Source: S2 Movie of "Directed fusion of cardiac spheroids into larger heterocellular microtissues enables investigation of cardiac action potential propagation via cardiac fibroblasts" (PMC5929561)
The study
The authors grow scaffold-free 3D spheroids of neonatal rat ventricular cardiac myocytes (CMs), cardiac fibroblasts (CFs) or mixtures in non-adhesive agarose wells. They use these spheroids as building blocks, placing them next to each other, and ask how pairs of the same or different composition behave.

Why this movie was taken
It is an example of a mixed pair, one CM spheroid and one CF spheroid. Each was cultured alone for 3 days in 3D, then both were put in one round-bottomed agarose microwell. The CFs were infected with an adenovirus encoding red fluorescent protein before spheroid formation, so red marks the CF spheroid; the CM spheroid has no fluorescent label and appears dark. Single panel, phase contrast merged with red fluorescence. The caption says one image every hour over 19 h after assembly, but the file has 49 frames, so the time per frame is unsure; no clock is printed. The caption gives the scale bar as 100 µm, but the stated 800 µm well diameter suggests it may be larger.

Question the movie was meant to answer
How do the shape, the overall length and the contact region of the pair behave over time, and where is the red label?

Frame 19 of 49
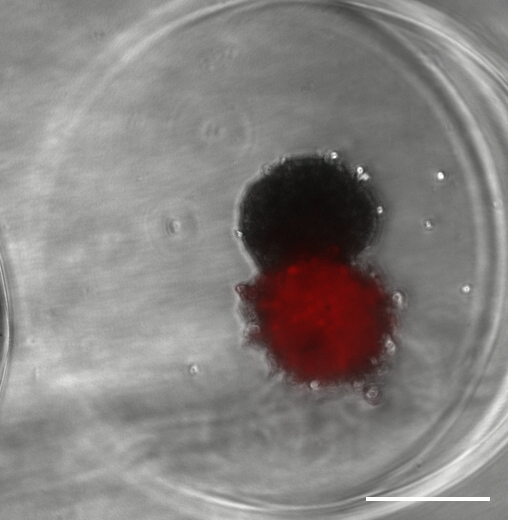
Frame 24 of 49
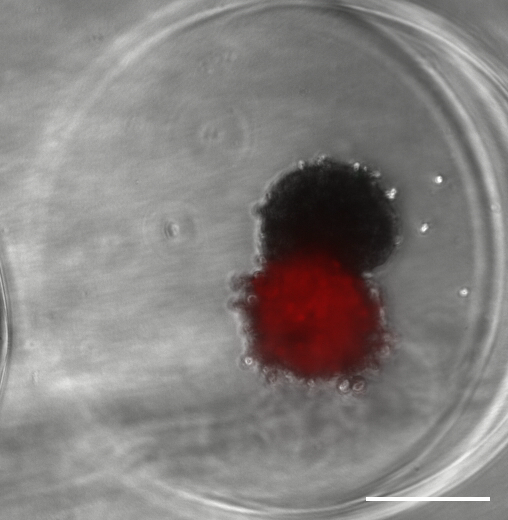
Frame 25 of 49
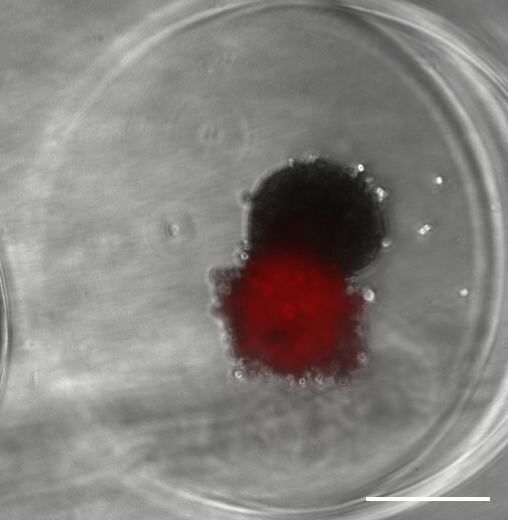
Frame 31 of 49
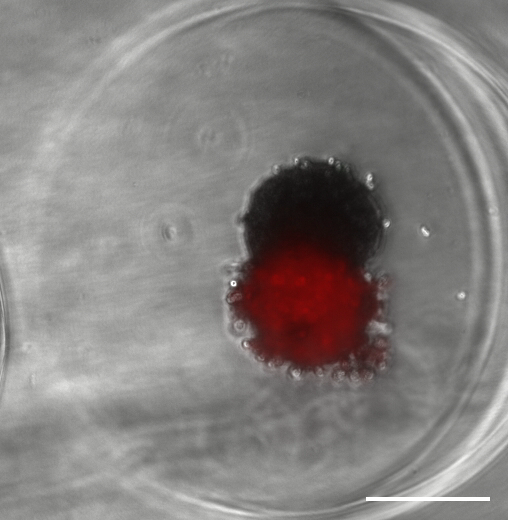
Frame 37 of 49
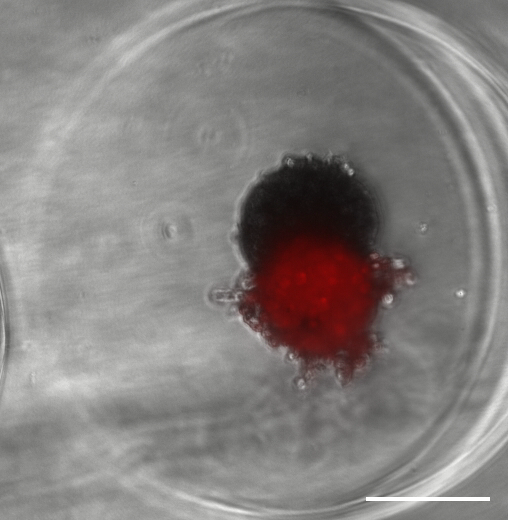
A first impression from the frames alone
Fibroblast front moves deep into the myocyte outline while both bodies keep their width: cupping or out-of-plane tilt. Seen: the myocyte cap beyond the RFP front becomes much shallower, dark tissue flanks the front on both sides, and neither body widens as volume-conserving rounding would predict. The RFP spots inside the fibroblast core look sharper than the leading RFP edge. Known: in other systems a more cohesive tissue tends to be surrounded by a less cohesive one. Inference: the myocytes may be starting to engulf the fibroblasts, with fibroblasts as the inner tissue. The diffuse leading edge fits equally well with one body tilting over the other, so that part of the front lies outside the focal plane.

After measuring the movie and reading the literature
Fibroblast ball bulges into the heart-muscle ball
In one filmed pair, a ball of heart fibroblasts stays domed and overlaps deeply with a ball of heart muscle cells as they fuse, but this single view cannot tell partial wrapping from one ball lying obliquely over the other.

The decisive test, a 3D view with both cell types labelled, cannot be run on these files. Everything below concerns one myocyte-fibroblast pair filmed from one direction, with one junction in S3 for comparison.

The geometry is real. From frame 19 to 49 the myocyte cap beyond the red front shrinks from 102 to 74 px and the neck widens from 95 to 135 px, while neither body widens by more than a few pixels. Dark flanks behind the front grow on both sides to about 30 px, under 5 of 5 segmentation settings. At the fibroblast centre they shrink instead, so any collar is confined to the junction.

Two of the first reader's clues weaken. The front blurs, but the rear and one side blur similarly, so blur does not point to the junction. Constant width is also modest evidence: equal-volume fusion with this neck would be 203 px long and 151 px wide, against 203 and about 141 observed. Outline volume falls about 12%, and the S3 fibroblast spheroid alone loses 9% of its area, so compaction may cover the gap.

A sign of hidden depth remains. In 34 of 34 frames from 7 to 40 the narrow neck is darker than both wider bodies, against at most 1 of 6 earlier frames. Extra depth or denser tissue could do this; values are near the movie's floor, and the darkening precedes the cap change at issue. Two-circle fits do not discriminate. Pure tilt would need about 67 degrees.

In S3 the cap also shortens (159 to 128 px) and the neck widens, but the flanks do not grow. So overlap repeats and the collar sign does not, although that myocyte ball is narrower than the fibroblast ball, which makes this a weak negative.

The source paper reports fast fusion, separate regions and no myocyte core. Its single 15 h section shows a myocyte-rich arc on a fibroblast-rich body, compatible with cap or cup. Myocyte spheroids carry more cadherin, which simple adhesion theory reads as myocytes inside. The nearest opened paper proposes epithelial cells migrating over a mesenchymal spheroid. What is left as new is the measured time course in this one pair.

I commit to partial fusion with a convex fibroblast front, some depth overlap and compaction (about 60%). Early cupping stays possible (about 20%), mainly rigid tilt about 15%. Mechanism is untested.

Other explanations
1. Early cupping, CM around CF (about 20%). For: both flanks grow, 5 of 5 settings; the one 15 h section shows a peripheral CM arc; the authors saw no CM core. Against: no flank growth in S3 (0 of 1); flanks shrink at the CF centre; no CM contour over RFP; the one 7 h section shows a broad side-by-side boundary with some Vim-positive cells around the CM region. Western blots show far more N- and pan-cadherin in CM spheroids, which by simple differential adhesion predicts CM inside.
2. Mainly rigid tilt (about 15%). For: two-circle fit, dark neck. Against: needs about 67 degrees, implausible against gravity in a hemispherical-bottomed well (inference; well shape); length already explained by fusion; sections show fusion.
3. RFP scatter or CF migration alone (about 5%). For: CM-facing blur at one of two S3 edges, CF migration inferred in the paper. Against: does not shorten the cap or widen the neck; front blur is not specific in this movie.

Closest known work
Nearest opened: PMC7387529. Same: a heterotypic pair fuses fast, and the authors propose one cell type moves over the dense mesenchymal spheroid, leaving it inside; they also note compaction disturbing the liquid-drop fit. Differs: RPE and limbal mesenchymal cells, not heart.
PMC5929561 (source, opened): same pair; rapid fusion, segregation, no CM core; no domed front or collar described.
PMC13684131 (opened, passages): high fibroblast surface tension predicts a core position, yet many mix; tumour cells.
PMC7854667 (opened, passages): fused cardiac spheroids; passages read give no wrapping result. PMC8596109 (opened, no match for engulf/envelop/heterotypic).
Source ref 73, chick fibroblast-myocyte aggregate pairs, is known only through the source and was not opened.
Left as new: only the measured time course of dome and flanks in one rat CM-CF pair; wrapping itself is not shown.

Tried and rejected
Front blur as evidence of tilt or cup: rejected, the rear and one side blur as much; an earlier draft of this report wrongly said the sides did not. Volume loss as proof of hidden depth: rejected, about 12% is near the compaction suggested by S3. Two-circle fit as proof of stacked intact spheres: non-discriminating. Phase darkness to thickness: rejected, near floor. Late smooth lower-right edge as a CM contour: not established. A first S3 cap measure stopped at frame 23 with little change; the later one covers frame 49 and shows shortening; in frames 25 and 31 that CM touches the image edge. Searches gave no cardiac CM-over-CF engulfment paper; this is not proof of absence.

